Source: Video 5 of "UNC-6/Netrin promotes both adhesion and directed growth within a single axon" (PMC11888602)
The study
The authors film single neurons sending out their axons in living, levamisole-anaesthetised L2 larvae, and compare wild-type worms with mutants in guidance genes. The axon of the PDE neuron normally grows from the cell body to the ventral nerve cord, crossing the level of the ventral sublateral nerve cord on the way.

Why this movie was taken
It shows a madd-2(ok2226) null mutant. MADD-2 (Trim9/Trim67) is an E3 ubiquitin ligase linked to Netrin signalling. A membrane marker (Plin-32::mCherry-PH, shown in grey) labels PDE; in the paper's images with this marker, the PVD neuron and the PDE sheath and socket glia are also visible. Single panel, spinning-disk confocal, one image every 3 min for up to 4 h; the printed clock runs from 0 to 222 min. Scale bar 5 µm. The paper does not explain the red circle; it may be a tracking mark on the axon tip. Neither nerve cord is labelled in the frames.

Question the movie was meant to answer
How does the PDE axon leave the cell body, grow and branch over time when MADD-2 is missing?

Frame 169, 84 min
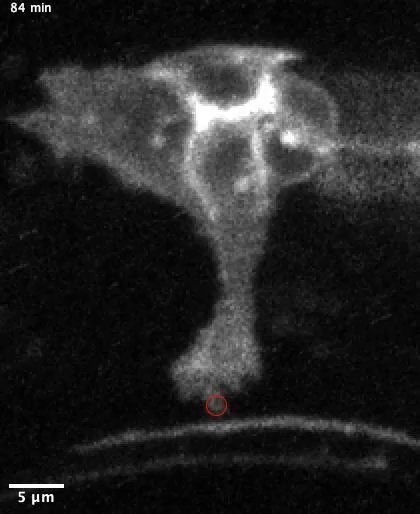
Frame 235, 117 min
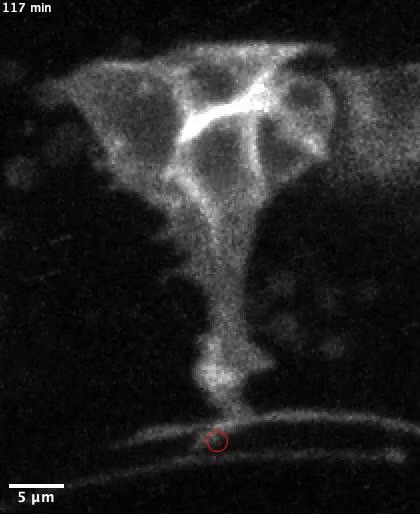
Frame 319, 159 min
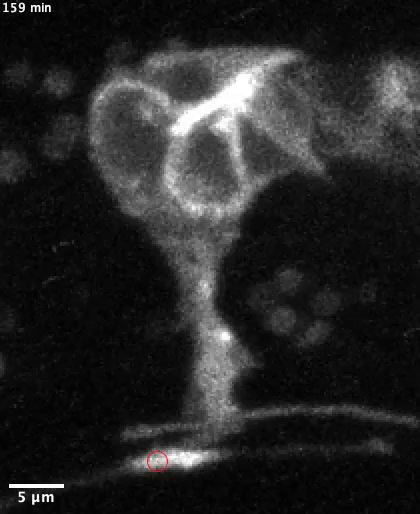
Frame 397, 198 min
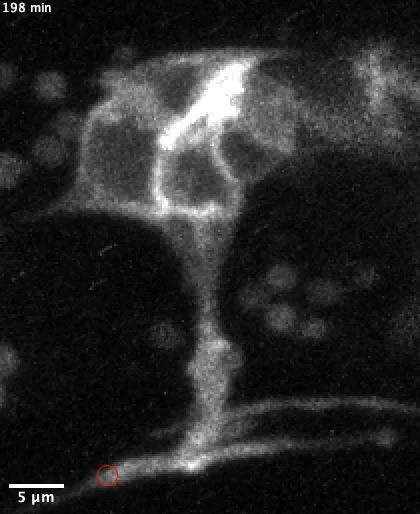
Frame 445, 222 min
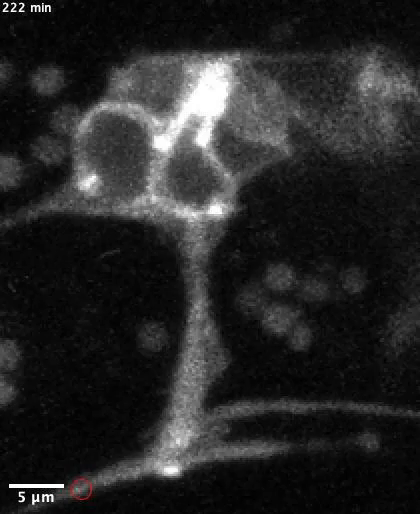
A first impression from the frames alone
Nearer neurite loses its segment beyond PDE and seems to bend down along PDE's shaft toward the farther track. Frames: at 159-162 min a short stretch of the nearer process still extends past PDE. It fades from about 171 min, and by 207-222 min the remaining side curves into the shaft near the T junction, with fine strands fanning between the two tracks. Inference: this neurite may be rerouted, zipped onto or pulled by the new PDE axon, so the pioneer axon would reshape an older neurite instead of only following it. Overlap in one view, or PDE's own side filopodia, could look alike.

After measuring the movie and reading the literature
Neighbouring fibre shortens, but is not rerouted
In one worm, a neighbouring nerve fibre slowly dims and the part of it lying beyond the new PDE axon is lost, but the rest does not come closer to the second track, so this movie does not show the new axon bending or zipping it.

The tests that would settle this (z-stacks, a second label, PDE ablation) cannot be run on the movie, and the event is seen in one animal. What can be tested is geometry, and it goes against rerouting.

In this madd-2 mutant the PDE axon crosses a nearer, older process with a free anterior end before reaching the farther cord track. The first reader saw the part beyond PDE vanish and the rest bend down along PDE.

The loss is there, but later than described. The segment can be picked out in nearly every frame to 210 min and is a stub from 213 min. Contrast is 50-63 to 162 min, 11-30 from 171 to 210 min and 4-9 afterwards. At the last step the adjoining process and the farther track barely change, so it is local. The dimming began well before PDE arrived, although it was then largely shared with the rest of the process, and the visible tip had moved 2-3 µm toward PDE by about first contact, partly perhaps through focus. The segment outlived contact by roughly 100 min.

The bend does not survive a control. Both tracks tilt near PDE by late times. Their gap just posterior to the shaft widens, from 36.7 to 41.9 pixels, with 10 of 10 final time points above 40; an artificial 5-pixel bend would have been detected. PDE's branch on the farther track may bias its centre, and the shaft hides the last stretch, so a very short join cannot be excluded. The fan is real and is continuous with PDE's bright membrane. PDE filopodia, described in the paper, are the simplest source, but one label cannot prove it.

Only one of five other movies is testable. In slt-1, a similar process extends past an axon standing from the start; the visible overhang falls from 25-33 to 5-10 pixels by 126 min, with the rest straight. The whole process halved in contrast at that step, so this may be focus. It shows that such a loss can appear without bending, not why.

I found no account of these neurites in the text read or the figures viewed; wild-type panels also show a free end. The nearest known process is shaft zippering in culture, whose signature, shafts joining, is absent.

Against my reading stand the abrupt, local final loss at PDE's shaft and brightening beside it. Contact-induced retraction therefore keeps about 10%. Rerouting I put at 5%.

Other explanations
(1) Leaving the imaged depth as the larva rolls, rather than true withdrawal (a version of the best explanation; about 35% as main cause of the fading). For: gut granules appear from about 99 min, apparent tip length flickers, contrast drops at 162-165 min, and the slt-1 loss coincides with whole-process dimming. Against: adjoining parts keep their contrast at 210-213 min.
(2) Bleaching alone, about 5%. For: the whole process lost about half its contrast. Against: the final loss is sudden and local.
(3) Contact with PDE makes the tip retract, without rerouting, about 12%. For: the stub ends at the shaft. Against: dimming and some shortening precede or coincide with first contact, and the segment lasted about 100 min after it; 1 animal.
(4) Rerouting, zippering or pulling by PDE, about 5%. For: the slope near the shaft increases and the shaft hides the last stretch; PDE's web could mask a short join. Against: the gap widens rather than closes.
The remainder is unassigned.

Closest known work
PMC5478281 (opened, passages): nearest known. Axon shafts zipper in cultured mouse olfactory explants; it also cites C. elegans VNC flip-over after interneuron loss (Aurelio et al. 2002, not opened), absent in immobilised worms. Same: the kind of process proposed. Different: shafts there visibly join; here the gap widens and the worm is anaesthetised. Nothing new about zippering is left.
PMC11888602 (source, opened): PDE behaviour described, neighbouring neurite not. Left as new at most: one unexplained tip loss.
PMC4699001, PMC11760026, PMC3680500: search openings only; no match to a pioneer reshaping an older neurite. Five searches in all.

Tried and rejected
Single-frame leftmost-tip detection was noisy, because the farther track and scale bar enter the window. Ridge tracing left of the shaft jumped to the soma or PDE's branch in several windows (159-165 and after 195 min), so those separations were discarded. A farther-track tail brightness control was spoiled by the scale bar and PDE's branch. A first automatic slt-1 measure failed and was replaced by measurement at hand-read crossings with a blank control. PQR was considered as the neurite's identity but could not be established.

